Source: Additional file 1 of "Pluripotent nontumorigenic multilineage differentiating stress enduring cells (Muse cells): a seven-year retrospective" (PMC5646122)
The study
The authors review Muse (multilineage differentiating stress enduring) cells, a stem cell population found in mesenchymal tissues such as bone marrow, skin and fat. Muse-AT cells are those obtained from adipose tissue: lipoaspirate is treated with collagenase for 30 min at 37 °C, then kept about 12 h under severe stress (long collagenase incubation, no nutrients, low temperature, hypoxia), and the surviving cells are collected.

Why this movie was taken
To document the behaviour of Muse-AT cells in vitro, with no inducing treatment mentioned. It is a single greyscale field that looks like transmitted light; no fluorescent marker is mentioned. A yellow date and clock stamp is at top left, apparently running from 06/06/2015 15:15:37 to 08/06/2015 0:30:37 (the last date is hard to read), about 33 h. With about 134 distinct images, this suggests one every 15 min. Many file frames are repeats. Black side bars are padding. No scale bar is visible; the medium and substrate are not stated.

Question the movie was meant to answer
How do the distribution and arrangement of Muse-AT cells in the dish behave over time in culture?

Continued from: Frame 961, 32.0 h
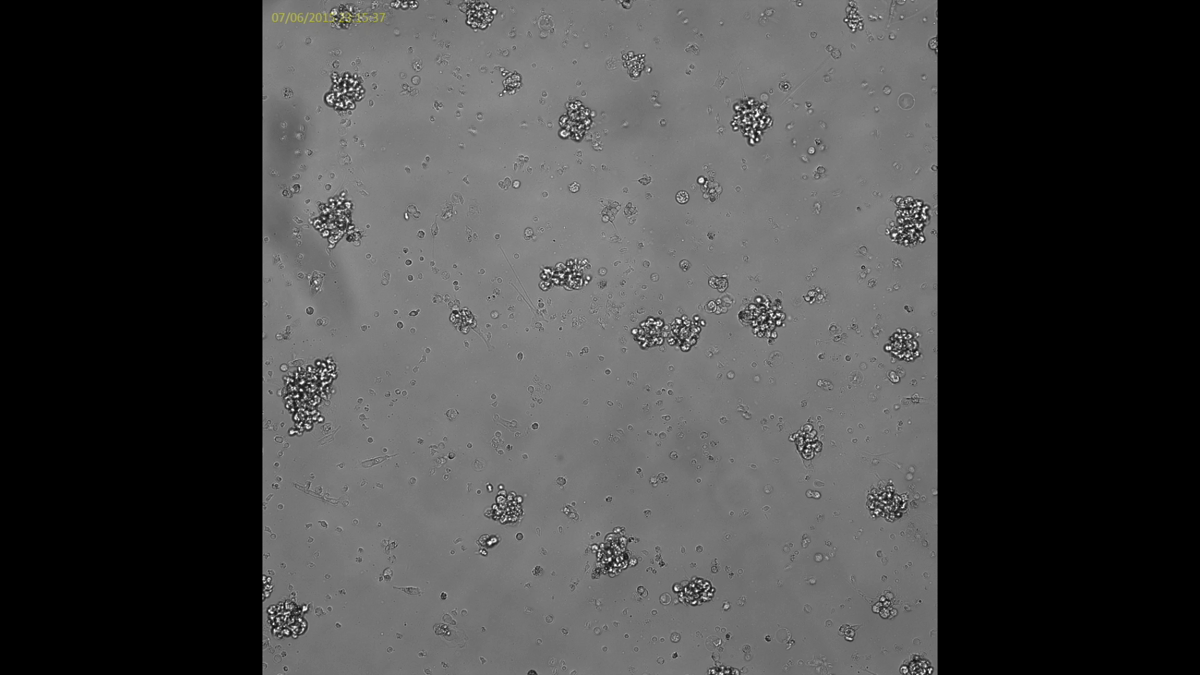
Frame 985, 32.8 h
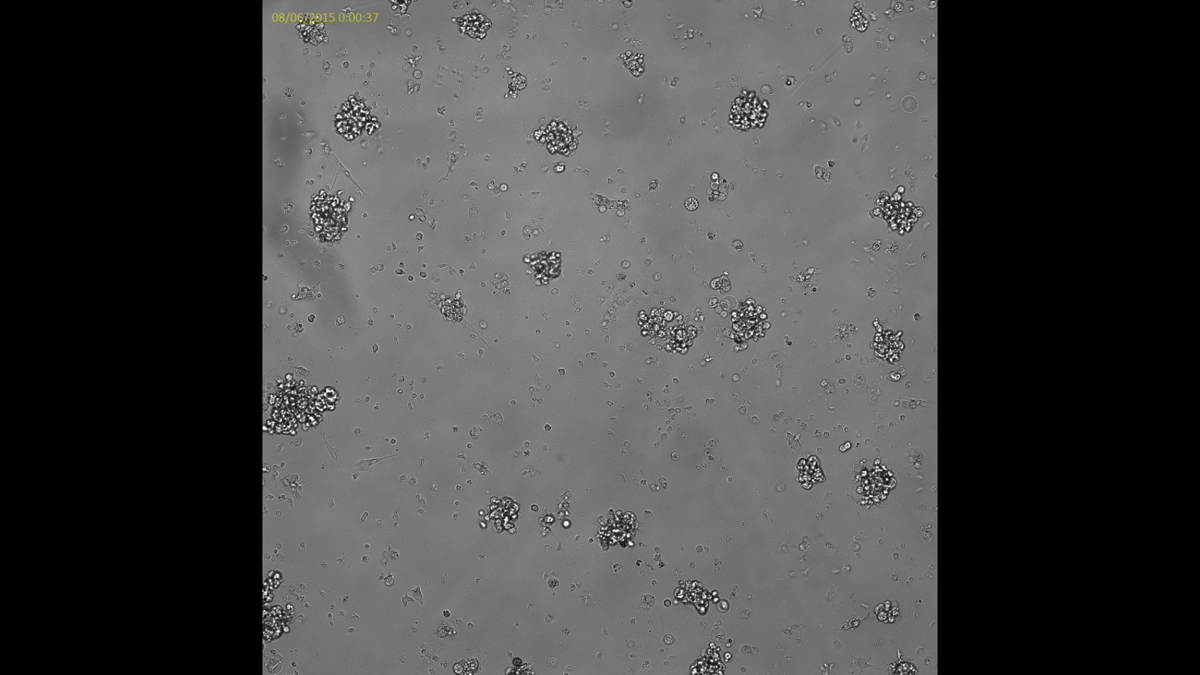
The clusters keep reversing earlier moves, so the population is still in mechanical tug-of-war rather than settled. Left of centre, the small cluster moves away from its process again; the far tip stays fixed and the shaft lengthens, so the attachment outlasts repeated changes in pull and doesn't simply reel the cluster in.

Of the long strands uncovered by the larger cluster, only a short upper part remains at 32.2 h, and none is distinct by 32.5 h. A pale, granular group now lies near the lower end of that remnant, so the stretched cells probably retracted into it. The cluster rounds up by 32.5 h and moves back toward it.

Near the left edge, a spindle only faintly seen at 32.0 h stands out above a cluster by 32.5 h and elongates by 32.8 h, while a thin process from the cluster reaches toward it, probably another driver or anchor. The joined mass below swings sideways but holds. The central pair bridges again, so its last separation was also temporary; the lower-right pair converges without touching. I see no clear division.

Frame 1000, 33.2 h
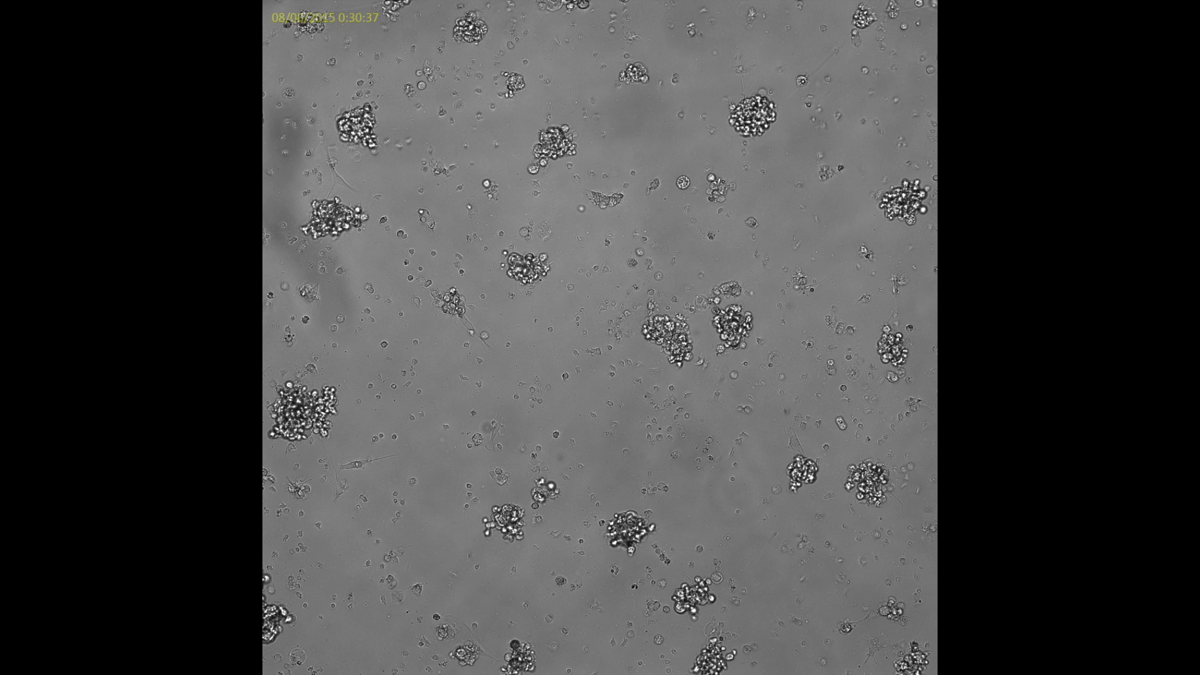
The population reaches the end of the recording still gathering, pulling and reversing rather than settling. In the lower centre, scattered small bodies string together by 33.0 h and form a small knot by 33.2 h, so local capture continues. The cluster near the centre stretches upright at 33.0 h, then widens and ends further left, probably as cells gripping the substrate contract their actomyosin in changing directions. Left of centre, the small cluster's process keeps its far tip in place, supporting an adhesive anchor.

The joined mass near the left edge holds. The central pair stays bridged and its lobes draw closer, but earlier bridges broke, so lasting fusion is unproven.

Overall, mostly dispersed cells became separate, mobile clusters, with spread, spindle-like cells among them and less than half as many loose bodies on the ground as at the start. Relocation and adhesion explain this better than proliferation, since I saw no clear division, though dense clusters could hide some. Without markers, neither the drivers nor the clustered cells can be identified as Muse-AT.

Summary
Stress-selected cells from human fat changed from a mostly dispersed population into separate, mobile clusters. At 0 h, roughly a thousand small round cells lay singly or in short chains among granular clumps and a few large cells. Local gathering built compact masses by 3.8 h, too quickly for division to explain, and their number peaked at about 37 by 10-14 h. Meanwhile some large cells attached and became spindles, one by 4.5 h and another by 8.8 h, probably through integrin adhesion and actin-driven spreading. From about 9.5 h clusters visibly travelled along separate, often reversing paths, with little more shared direction than chance, which argues against bulk flow. Between about 14 and 28 h the compact masses fell to about 26 while their median area grew by nearly half and their total area stayed near 9% of the field, so later growth was mainly coarsening by fusion. Clusters captured small groups, fused, split or touched briefly: the pair near the left edge joined by 29.6 h and held, whereas the central pair bridged and parted repeatedly. Adhesion competing with actomyosin traction would explain both outcomes. Loose bodies fell from about 990 to 430, mostly before 20 h. I saw no clear division; one doublet formed by 23.8 h is ambiguous, and clusters could hide some.

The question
The movie partly answers it. For the whole preparation the answer is clear: without any mentioned inducing treatment, dispersed cells (0 h) gather into many local clusters (15.3 h), which then move, exchange cells and sometimes join (22.5 and 29.0 h), leaving mostly separate, loose aggregates with spindle cells and singles between them (33.2 h). This agrees with the report that Muse-AT cells cluster spontaneously within 24 h on nonadherent plastic (PMC5442729), though the arrangement here is dynamic and does not reach a stable state. For Muse-AT cells specifically, the answer is uncertain. No marker identifies them, and the clusters could contain blood cells, dead cells or stromal cells. The aggregates also form by collection, so they don't demonstrate clonal, embryoid-body-like growth. One field without a control can't show whether this behaviour is peculiar to Muse-AT cells.

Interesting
First, a minority of spread cells may haul many passive ones. One crawling cell carried a round neighbour at its leading end (14.8-16.5 h), a spindle disappeared into a cluster (29.5 h), and processes often projected from cluster edges. Yet a broad flat cell stayed behind when its cluster left (17.8-19.3 h), so not every spread cell is a driver, and most drivers are hidden. I think the idea fairly likely. Sparse membrane labelling, then blebbistatin to block myosin II, would test it; staining for SSEA-3 (a Muse marker), CD45, CD90 and viability would show who pulls whom, and whether macrophages are gathering dead cells.

Second, one process left of centre kept its far tip fixed while its shaft lengthened and shortened (about 29.5-33.2 h). I am fairly confident it is an adhesive anchor; its role in steering is uncertain. Paxillin imaging, traction-force microscopy and laser cutting of the shaft could test both.

Third, cluster contacts differ in durability: one pair held from 29.6 h, another repeatedly came apart. The difference is clear but its cause is a guess: cadherin adhesion, sticky DNA from dead cells or unequal traction. Calcium chelation with cadherin-blocking antibodies, DNase and myosin inhibition, each compared with controls, could separate these.

